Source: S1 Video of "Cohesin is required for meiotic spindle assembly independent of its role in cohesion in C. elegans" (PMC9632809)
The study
The authors film female meiosis in living embryos inside anaesthetised adult C. elegans hermaphrodites. They compare control worms with mutants lacking proteins that hold chromosome copies together, and ask how chromosome structure relates to the form of the spindle, which is built here without centrosomes.

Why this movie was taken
It is the control (no meiotic mutation) against which the mutant movies are compared. It is filmed in utero and covers both meiotic divisions, from metaphase I through anaphase II. Green is mNeonGreen::tubulin (microtubules); red is mCherry::histone H2b (chromosomes). Single panel, single focal plane, spinning disk confocal, 100x objective, focus adjusted by hand during filming. The methods give 15 s between image pairs for most movies, but whether this applies to every frame of this file is unsure. Camera pixel size is 65 nm, so the field is about 32 µm wide if not rescaled. No clock or scale bar is visible in the two frames seen.

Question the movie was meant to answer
What do the spindle and the chromosomes look like, and how do they change over time, during the two meiotic divisions of a control embryo?

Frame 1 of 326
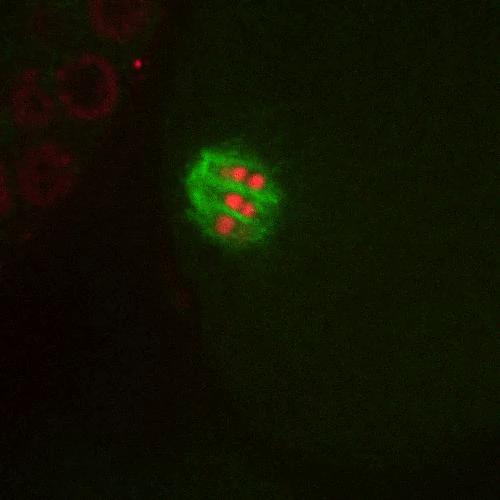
The spindle of a newly ovulated C. elegans oocyte is holding its chromosomes at metaphase I, inside the mother's uterus. Oocytes lack centrosomes, so microtubules gather around chromatin and motors and crosslinkers sort them into two poles. Six bivalents, each a pair of homologs joined by a crossover and by cohesin, normally align here. Anaphase I separates homologs and anaphase II separates sister chromatids; each time one set is discarded in a polar body, leaving a haploid maternal set. This control shows how intact chromosomes and spindle behave, for comparison with mutants lacking cohesion.

Tubulin forms a compact, barrel-like spindle about 6 µm long, with bundles running alongside the chromosomes. H2b marks roughly three bivalents in this plane, stacked across the spindle; at least two show paired lobes pointing along the bundles, as expected if homologs face opposite poles. The remaining bivalents are probably out of focus. No gap separates two chromosome sets, so anaphase has not begun. The spindle sits near the embryo's edge with its axis pointing roughly toward the cortex. In other work this spindle shortens and rotates just before anaphase I, so this one may be late in metaphase. The ring-shaped H2b nuclei outside the embryo are probably maternal germline nuclei.

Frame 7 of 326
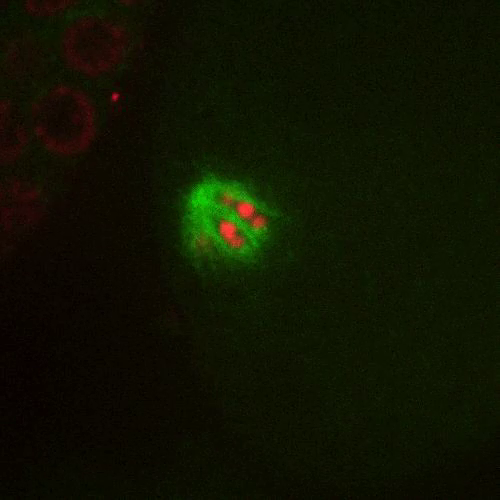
The oocyte is still holding its bivalents at metaphase I: the two clearest H2b pairs keep their lobes close together, so homologs probably remain joined by cohesin. The spindle has turned by roughly 20° in six frames. That is about 90 s at 15 s per frame, but only about 30 s at the 5 s interval used for similar in utero films (PMC10775986). The lobes and the microtubule bundles beside them swing together, while the maternal nuclei shift without turning, so the whole bipolar structure is reorienting rather than single chromosomes moving.

The axis now lies more obliquely to the nearest cortex, opposite to the turn toward perpendicular that precedes anaphase I in other work. This weakens my earlier suggestion of late metaphase. Cytoplasmic flow or an embryo roll could be responsible.

The third bivalent fades, probably leaving the focal plane as the spindle tilts or the focus changes. Tubulin looks denser at one cortex-facing corner, perhaps a pole coming into focus. The spindle shows no clear shortening.

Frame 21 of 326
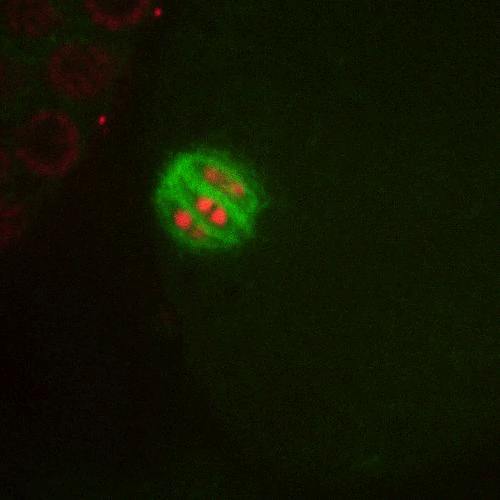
The oocyte remains in metaphase I, probably still waiting for the APC/C activity that precedes anaphase. Three bivalents are now in focus side by side, their paired H2b lobes all pointing along the spindle axis. The lobes have not sorted into two sets, so homologs are probably still linked by cohesin. The bivalent at one flank was only a faint smudge before, so it probably entered the focal plane rather than newly congressed.

Tubulin now shows continuous bundles between and around the bivalents. In other C. elegans work, such lateral bundles ensheath chromosomes and help align them without centrosomes (PMC4481507). The spindle looks slightly larger, though focus may contribute, and it has clearly not shortened.

Over 14 frames, 1–3.5 min for intervals of 5–15 s, the spindle drifted about 2.6 µm relative to the maternal nuclei, mostly along the cortex, and now lies almost against it. Its axis stays oblique, with no convincing turn toward perpendicular. Motor-driven positioning or cytoplasmic flow could move it; these frames cannot separate them.

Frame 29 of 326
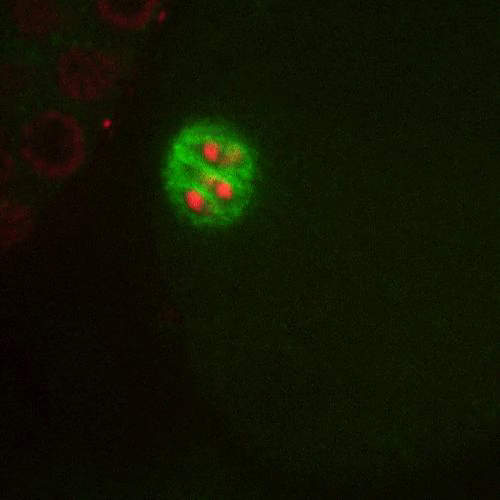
The spindle is still in metaphase I, but it looks shorter and rounder, which may mark the start of the pre-anaphase changes. Along its axis, the tubulin outline falls from about 6.6 to 6 µm within eight frames, roughly 40 s to 2 min depending on whether frames are 5 or 15 s apart, and much of the change comes early. In other C. elegans work, APC/C activity triggers spindle shortening, and dynein then rotates the spindle toward the cortex.

A tilt out of the focal plane could also shorten the outline. Each bivalent now has one sharp and one faint H2b lobe, and which side is faint differs among them. A single tilt could do this if bivalents lie at different depths. The paired lobes have not moved apart, so homologs are probably still linked.

The axis swings perhaps 15–25° toward perpendicular, partly reversing the earlier turn but remaining oblique. The spindle also slides nearly 2 µm along the cortex, well beyond the slight shift of the maternal nuclei, so it moves inside the embryo or with it.

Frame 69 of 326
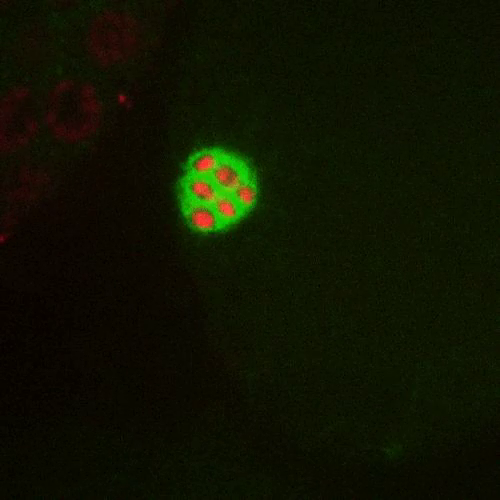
The spindle is still in metaphase I and has become compact, and it has probably tipped so that its axis points partly toward the viewer, bringing the metaphase plate into view. H2b now marks six separate bodies, the number of bivalents expected in C. elegans, instead of paired side views. They are unlikely to be three pairs of separated homologs, because two of the bodies in this arrangement still showed two lobes each just before. The spindle or the whole embryo could have turned.

Tubulin fills the gaps between all six bodies, so microtubules run between and around every bivalent. Before the tip, the outline fell from about 6 to 5 µm and tubulin became denser, while two bivalents still showed both lobes about 1 µm apart in the plane. Tilt alone would have foreshortened those lobes as well, so much of the shortening is probably real and may mark preparation for anaphase.

The spindle slid nearly 3 µm back along the cortex relative to the maternal nuclei, reversing its earlier drift.

At 15 s per frame this movie would last about 80 min, roughly twice the usual length of meiosis; 5 s, as in similar in utero films (PMC10775986), would give 27 min and fits better.

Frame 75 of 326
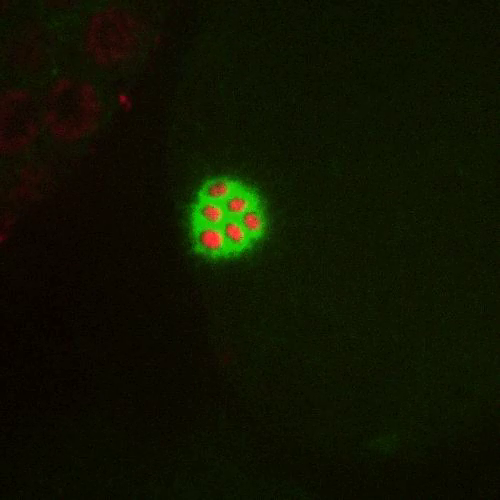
The oocyte still holds its six bivalents at metaphase I, and they are packing slightly closer together. The outermost H2b bodies lose about 10% of their spacing, gradually and in several directions, while the tubulin outline shrinks only a little. A simple tilt would compress mainly one direction, so the array may be tightening as microtubules shorten or are drawn inward before anaphase. A focus shift toward a pole where bivalents converge could look similar, and some H2b bodies do dim by the end.

All six bodies stay distinct, and none splits into two sets. The array keeps its arrangement with only a slight turn, so the microtubules between bivalents hold them as one mechanical unit.

The spindle slides almost 2 µm farther along the cortex while maternal nuclei and the embryo's faint edge stay nearly still. That argues against the whole worm or embryo simply translating, and favours transport inside the embryo, probably by kinesin-driven streaming or cortical motors. An embryo rolling within its outline remains possible.

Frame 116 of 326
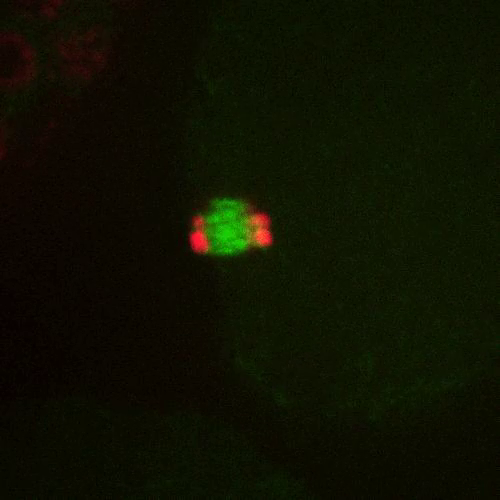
The oocyte has entered anaphase I: the bivalents have split, and two H2b sets now lie on opposite sides of the microtubules. The spindle first turned from its end-on view as its outline narrowed to about 4 µm along the coming division axis, consistent with pre-anaphase shortening and rotation. That tilt hides the exact onset, but the sets then moved steadily from about 2.5 to 4 µm apart. Separase has probably cut the cohesin joining homologs, while protected cohesin should still hold sister chromatids together.

The axis is now nearly perpendicular to the cortex, placing one set against it, probably for the first polar body, and the other toward the cytoplasm. In other work, dynein drives this rotation.

Tubulin dims and clears from the outer sides of the chromosomes, leaving a fibrous array between them. This fits polar microtubule loss and pushing by the central spindle, as reported elsewhere. Only about two bodies per set are distinct; the others are probably out of focus or overlapping.

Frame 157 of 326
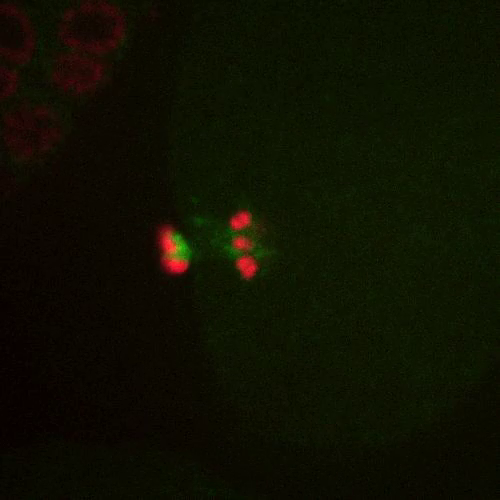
The oocyte has finished anaphase I, is probably sealing off its first polar body, and has begun rebuilding microtubules around the chromosomes it keeps. The two H2b sets gain only about half a micrometre, reaching roughly 4.5 µm apart, so most separation was already over. The tubulin array between them instead narrows from a broad barrel to a column little more than 1 µm wide, then breaks. In other work, an actomyosin ring closes around this central spindle; here the membrane and ring are unlabelled, so scission is inferred.

The outer set now sits beyond the faint cytoplasmic edge, with a tubulin wedge tapering back toward the oocyte, probably a central-spindle remnant.

The retained chromosomes spread into three distinct bodies, probably sister pairs, with others out of focus. Faint fibres appear among them and on their cytoplasmic side, which had been nearly clear of tubulin. This suggests early meiosis II spindle assembly around chromatin, although no bipolar spindle exists yet.

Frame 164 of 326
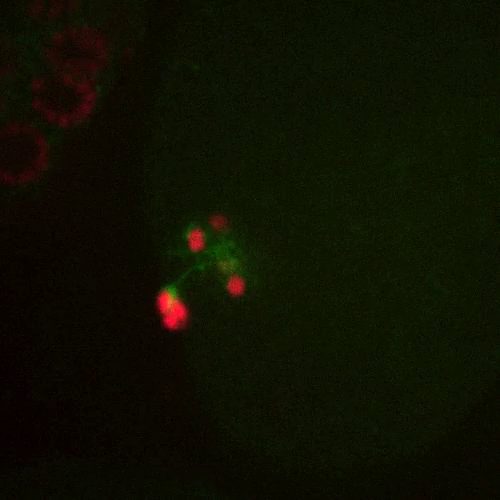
The oocyte is building its meiosis II spindle: microtubules now form an irregular mesh among the retained chromosomes, which are neither aligned nor gathered around two poles. Four H2b bodies, probably sister pairs, are visible instead of three, spread roughly 4 µm across around the tubulin. The other pairs are probably out of focus. Tubulin was sparse here before, so nucleation or stabilisation near chromatin is the likely source, as in other acentrosomal oocytes, although focus changes exaggerate the mesh's brightening midway.

The first polar body's tubulin remnant rounds into a clump, then appears as a small cap beside its H2b, perhaps disassembling or partly leaving focus. A thin tubulin strand now reaches from the mesh to it. This weakens my inference of scission at frame 157: a bridge may persist, or new microtubules may point that way.

The polar body also slides almost 4 µm along the embryo's edge, farther than the retained chromosomes or maternal nuclei, so the two sets no longer face each other squarely. Embryo rolling or cortical flow could cause this.

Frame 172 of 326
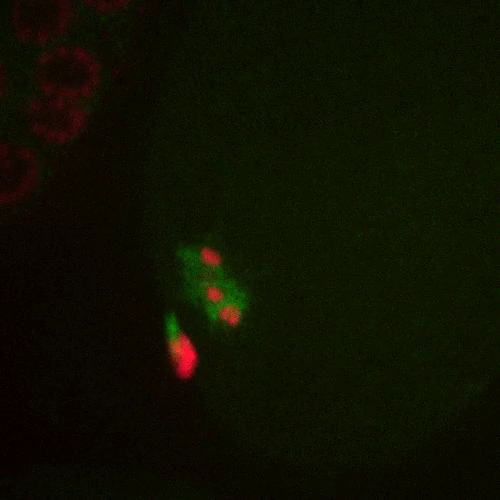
The oocyte is still assembling its meiosis II spindle, but the loose mesh has thickened into a continuous body of microtubules about 5–6 µm long that encloses most of the retained chromosomes. Tubulin brightens at the first step and stays denser through repeated focus shifts, so microtubule gain is likely, probably from nucleation near chromatin and motor-driven bundling. Three H2b bodies, probably sister pairs, lie in a loose row about 4 µm long with a fainter one between them. They drop in and out of focus, so I cannot call this congression. No two focused poles are visible, which fits prometaphase II.

The first polar body's tubulin cap regains a wedge about 2 µm long, so its earlier shrinkage was probably loss of focus rather than disassembly. Its strand to the mesh is no longer distinct, although faint links reappear briefly, so scission remains unresolved. The polar body slides about 2 µm farther along the embryo's edge relative to maternal nuclei, and the spindle roughly half that, consistent with rolling or cortical flow.

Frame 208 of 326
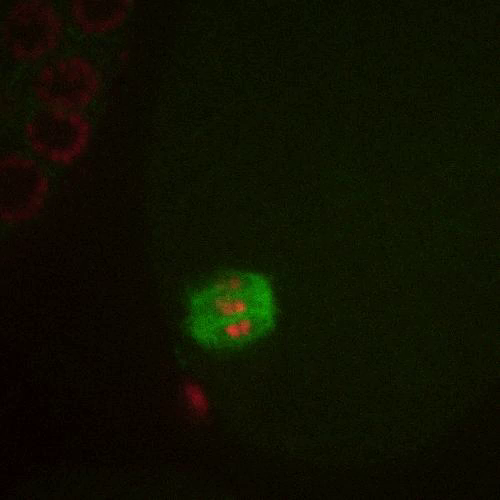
The oocyte has completed a bipolar meiosis II spindle and is holding its chromosomes at metaphase II. The irregular tubulin mesh first squares off, then resolves into a barrel nearly 6 µm long with bundles running between and beside the chromosomes toward two broad ends. The three H2b bodies in focus draw from a loose 4 µm row into a 3 µm stack, so they are probably congressing. Each now shows two lobes along the spindle axis, supporting my earlier reading of them as sister pairs and suggesting that sisters have bioriented. Motors and crosslinkers probably sort the microtubules as in meiosis I.

After that rapid assembly, the spindle is comparatively stable. The lobes stay about 0.7–0.75 µm apart, so protected cohesin probably still joins sisters. Late on, the spindle turns roughly 15° toward perpendicular to the nearby cortex, but without clear sustained shortening; embryo rolling could also cause this.

The first polar body loses its tubulin wedge within the first few frames, leaving only faint threads, while its H2b stays bright and sharp. Its microtubules have therefore probably disassembled even as the oocyte's own spindle gains tubulin. Its H2b fades only later, probably by leaving focus.

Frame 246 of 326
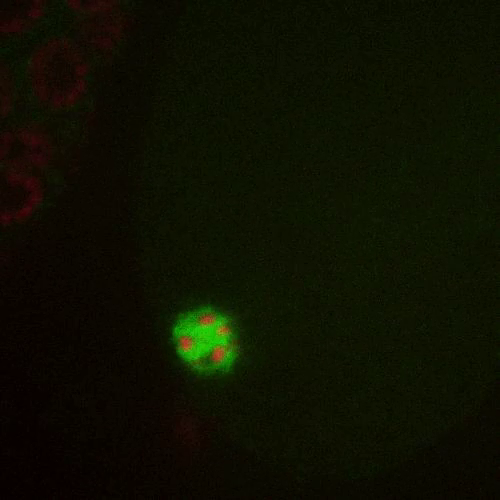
The oocyte stays in metaphase II for most of this interval, then shortens its spindle and begins to pull sister chromatids apart, so early anaphase II has probably started. The spindle keeps near-full length, about 5.6 µm, while three sister pairs line up between its bundles. Late on, it shrinks to about 3.8 µm within roughly 15 frames and tubulin becomes denser. Over the same frames, the paired H2b lobes move from about 0.75 to 1.35 µm apart in the plane. A tilt would shorten both distances, so this shortening is largely real. In other C. elegans work, spindle shortening likewise accompanies the first chromosome separation, anaphase A (PMC10775986). APC/C and separase activity are the likely triggers but are unlabelled here.

Before separating, the axis swings roughly 40° overall, so my "toward perpendicular" reading may simply have caught part of a larger roll. By the end, three bodies lie on one side of a tubulin-filled centre and one, about 2 µm away, on the other, as expected if two sister sets are parting obliquely to the view.

The first polar body's H2b returns sharply without its tubulin wedge, confirming that those microtubules are gone.

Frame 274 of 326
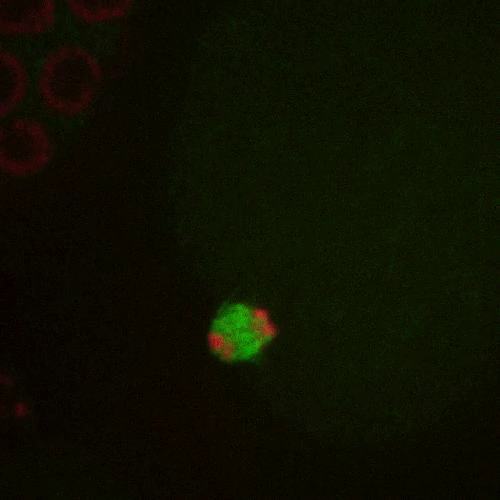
The oocyte is in anaphase II: H2b now marks two sets on opposite faces of the tubulin mass, so sister chromatids have separated, probably after separase cut the protected cohesin. The sets move gradually from a little over 2 to about 3.2 µm apart. The three bodies grouped on the cytoplasmic side at frame 246 stay together and shift to the spindle's edge, while the opposite body becomes part of a second group. That continuity supports my reading that separation had already begun.

The axis lies roughly perpendicular to the cortex, with one set close to it, probably destined for the second polar body. Chromosomes now sit at the tubulin margin with little signal beyond them, while a dense mass fills the space between. As in anaphase I, this fits polar microtubule loss and outward pushing by the central spindle, as laser ablation showed elsewhere for anaphase I (PMC5684144), though motion alone cannot prove pushing. The central microtubules remain broad, and scission is not visible. Spindle and embryo edge shift together, so most of this displacement is probably embryo movement.

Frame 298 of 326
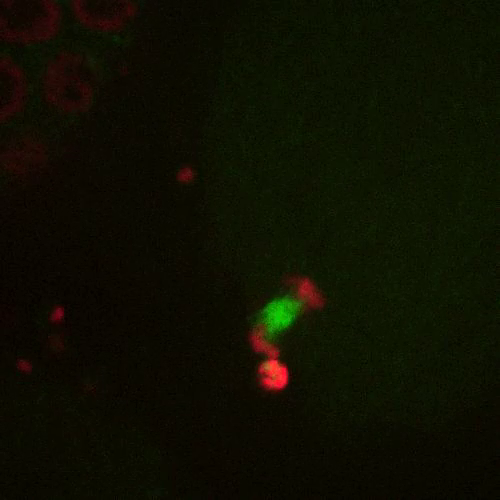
The oocyte is carrying anaphase II toward completion as its spindle remodels into a central spindle between the separated sister chromatids. The H2b sets move from about 3 to 4.3 µm apart, mostly early, then hold near that distance. Meanwhile tubulin narrows from a broad mass nearly 4 µm across to a dense column about 2 µm wide, with little signal beyond the chromosomes. Outer microtubules are probably lost while overlapping ones are bundled, and their sliding could push the sets outward, as proposed from other work. The column remains unbroken, so second polar body scission is not yet visible.

The outer set lies at the cytoplasmic edge, probably bound for the second polar body; the inner set should become the maternal pronucleus. A rounded H2b body about 2 µm wide comes into focus beside the outer set, probably the first polar body. The late axis swing of about 20° coincides with this focus change, so embryo rolling may explain it.

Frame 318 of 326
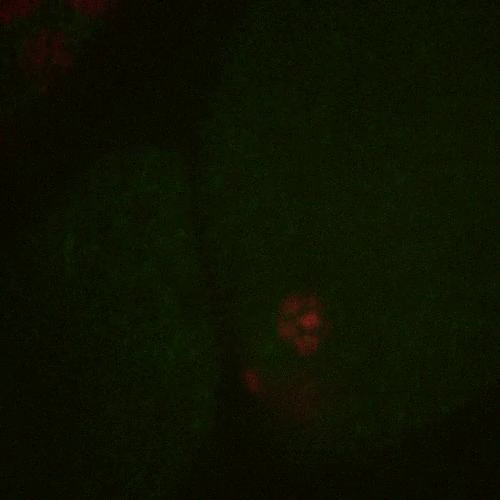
The oocyte is in late anaphase II, and its central spindle thins and then largely disappears. While tubulin is still bright, the column narrows from about 1.8 to 1.3 µm; within about ten frames it then fades until almost nothing links the two sets. The outer H2b set stays sharp and undimmed throughout that fading, so microtubule loss is likely, although the first polar body and maternal nuclei blur as a neighbouring embryo appears, so a focus sweep may exaggerate it. Scission of the second polar body is not visible.

The retained set opens from an edge-on clump into a rosette about 3 µm wide, with five H2b bodies around one, matching the six chromatids of a haploid set. The outer set keeps its edge-on arc, so the inner one probably tilted or loosened independently, though optical sectioning may contribute. The sets reach only about 4.5–5 µm apart. The retained bodies remain distinct, with no pronucleus apparent yet.

A separate compact H2b body, only about 1 µm wide, slides some 5 µm along the gap between embryos, passing the much larger first polar body. It lies outside the oocyte and is perhaps a uterine sperm.

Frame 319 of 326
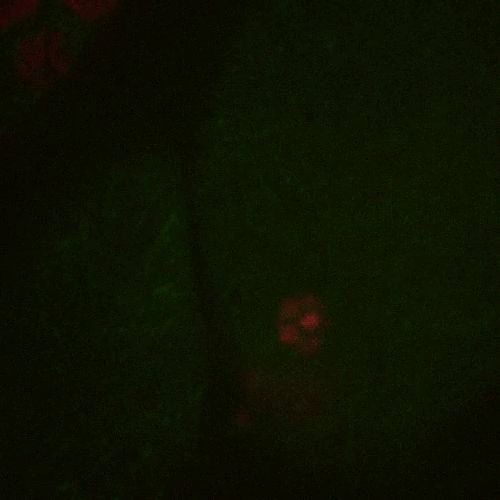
The oocyte shows no clear new step in late anaphase II: the two sister-chromatid sets keep their positions, still about 4.7 µm apart. The outer H2b set fades in place while the maternal nuclei and the neighbouring embryo's microtubule patches sharpen, so it has probably left the focal plane rather than been expelled or lost chromatin. The first polar body is likewise only a broad out-of-focus haze beside it. A small, faint H2b body also appears about 2 µm farther along the embryo's edge, in the gap between embryos. It is too small to be the first polar body and does not arise at that polar body's place. It resembles the compact body that slid through this gap before, so it is more likely another such body, perhaps a uterine sperm.

The retained chromosomes keep their open rosette, with no rounded nucleus, so pronucleus formation is not yet apparent. Only about five bodies are distinct in this plane, compared with six when the rosette was better focused. Tubulin remains near cytoplasmic background between the sets. This fits central-spindle disassembly, but with the outer set out of focus, a surviving thin bridge or completed scission would both be hard to detect.

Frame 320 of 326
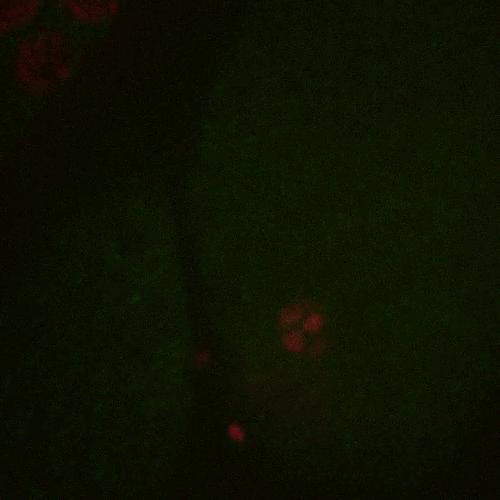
The oocyte shows no clear new meiotic step: the retained chromosomes keep their place as a loose rosette, with three H2b bodies distinct and others faint. They still show no rounded nucleus, so the maternal pronucleus is not yet apparent. Tubulin stays at cytoplasmic background around them, consistent with central-spindle disassembly, though the neighbouring embryo's microtubules also blur, so focus has shifted again.

The outer sister set can no longer be told apart from a faint haze that also covers the first polar body's place, so loss of focus remains more likely than extrusion. Two compact H2b bodies lie in the gap between embryos, about 5 µm apart: a sharp one about 1.2 µm wide, which is probably the small body seen just before shifted about 1 µm, and a fainter one not visible earlier. Both are probably condensed chromatin outside the oocyte. Uterine sperm fit their small size and their movement along the gap, if sperm carry this histone; a polar body of the neighbouring embryo is also possible. Second polar body scission stays unresolved.

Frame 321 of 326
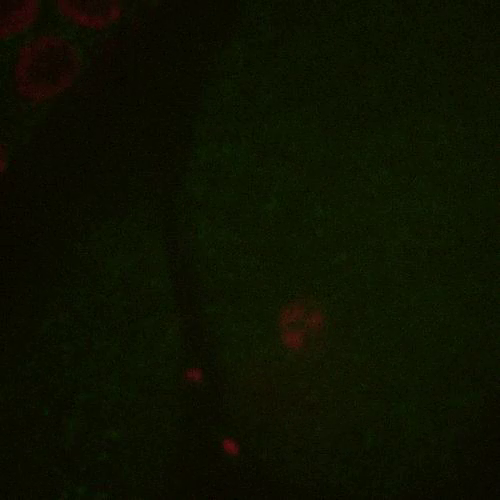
The oocyte shows no clear new meiotic step: its retained chromosomes hold position as a loose rosette, with about three H2b bodies around a darker centre. They dim and blur slightly while the maternal nuclei sharpen into rings, so the softer look is probably a focus shift rather than decondensation. No rounded pronucleus is apparent. Tubulin remains a grainy cytoplasmic signal without a spindle or central column, consistent with disassembly after anaphase II.

The two compact H2b bodies in the gap between embryos slide together about 1 µm along it, keeping roughly 5 µm between them, while the retained chromosomes barely move. This supports their being outside the oocyte, carried by uterine fluid or by movement of the neighbouring embryo. The formerly faint one is now sharp and similarly small, making a pair of uterine sperm somewhat more plausible, though polar bodies remain possible. The outer sister set is still at most a faint haze, so second polar body scission stays unresolved.

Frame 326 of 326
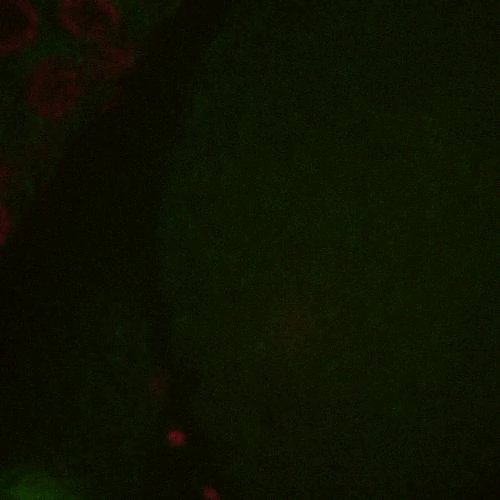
The oocyte ends the movie after anaphase II, with its retained maternal chromosomes still condensed and no pronucleus visible. They hold position as a rosette roughly 3–4 µm across, and when best focused about five H2b bodies pack closely together, perhaps six, as a haploid set requires. They then fade abruptly to a haze as the maternal nuclei also change in sharpness, so this is focus loss rather than decondensation. Tubulin shows no spindle or central column around them while they are sharp, supporting disassembly after anaphase II.

A third compact H2b body joins the two between embryos. All three, spaced about 3.5–5 µm apart, shift together and pass in and out of focus. Two smaller bodies appear briefly beside the maternal nuclei. Uterine sperm now seem likelier than polar bodies for at least some of them, although polar bodies remain possible.

The neighbouring embryo shows a dense tubulin patch, possibly a mitotic spindle or aster. The outer sister set never returns clearly, so second polar body scission remains unresolved.

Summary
The oocyte builds two spindles without centrosomes, using microtubules around and between its chromosomes to divide them twice beside the cortex. Minutes assume 5 s per frame, the interval of similar in utero films (PMC10775986); 15 s would make anaphase I about three times too long.

At metaphase I (frames 1–75, about 0–6 min), a barrel about 6–7 µm long holds paired-lobed bivalents. It shortens to about 5 µm by frame 66 while lobes are still seen side-on, then six bodies appear nearly end-on. By frame 116 (10 min), homologs are 4 µm apart and tubulin lies mainly between them. That central spindle thins to a column about 1.2 µm wide and breaks near frame 147 (12 min), leaving one set outside the cytoplasmic edge.

Microtubules then reappear around the retained chromosomes as a mesh (frames 147–172) and form a metaphase II barrel by about frame 190 (16 min). It shortens from 5.6 to 3.8 µm over frames 228–243 (19–20 min) as sister lobes begin to part. Sister sets are clearly apart by frame 274 (23 min) and reach 4.5–5 µm. The column fades at frames 305–313 (about 26 min), leaving a condensed rosette of six bodies. Cohesin cleavage, motors and cytokinetic membranes were not labelled, so their roles are inferred.

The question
The movie answers the question partly: overall form and sequence are clear, but exact timing and final scission are not. A control embryo makes a compact bipolar spindle at each metaphase, with bundles running beside and between two-lobed chromosomes (frames 1, 21 and 208). Six bodies at frame 75 fit six bivalents. In both anaphases, chromosomes form two sets with microtubules concentrated between them (frames 116, 274 and 298), and the central spindle narrows. Between divisions, microtubules pass through an unaligned mesh (frames 157–172). Spindle tilt hides anaphase I onset; anaphase II begins at about frames 231–243, when the spindle shortens and sister lobes separate. Focus loss hides second polar body scission. One embryo cannot show how cohesion shapes the spindle; that needs the mutants.

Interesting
1. The first polar body keeps a tubulin wedge until about frame 173, then loses it within a few frames while its H2b stays sharp, just as the oocyte's chromosomes gain a full spindle. Its abundant chromatin builds no barrel in the planes seen. Chromatin alone may be insufficient, with tubulin or assembly factors limiting. Confidence is good for the loss and low for the cause. Membrane-labelled z-stacks and photobleaching the wedge could test closure and exchange.

2. The metaphase I spindle slides about 3 µm along the cortex and then back (frames 7–75), more than the embryo's edge moves. Streaming or cortical motors could carry it, but the embryo could also roll. Confidence is moderate for the displacement and low for the mechanism. Tracking yolk granules and the spindle in 3D, with and without kinesin-1, would separate these.

3. The retained chromatids stay as a spaced rosette, five around one, after the column disappears (frames 311–325). Faint microtubules, chromosome-surface proteins or viscous cytoplasm might hold them apart. Confidence is moderate for the spacing and low for the cause. Z-stacks with acute microtubule depolymerisation, or depletion of surface proteins, could test this.

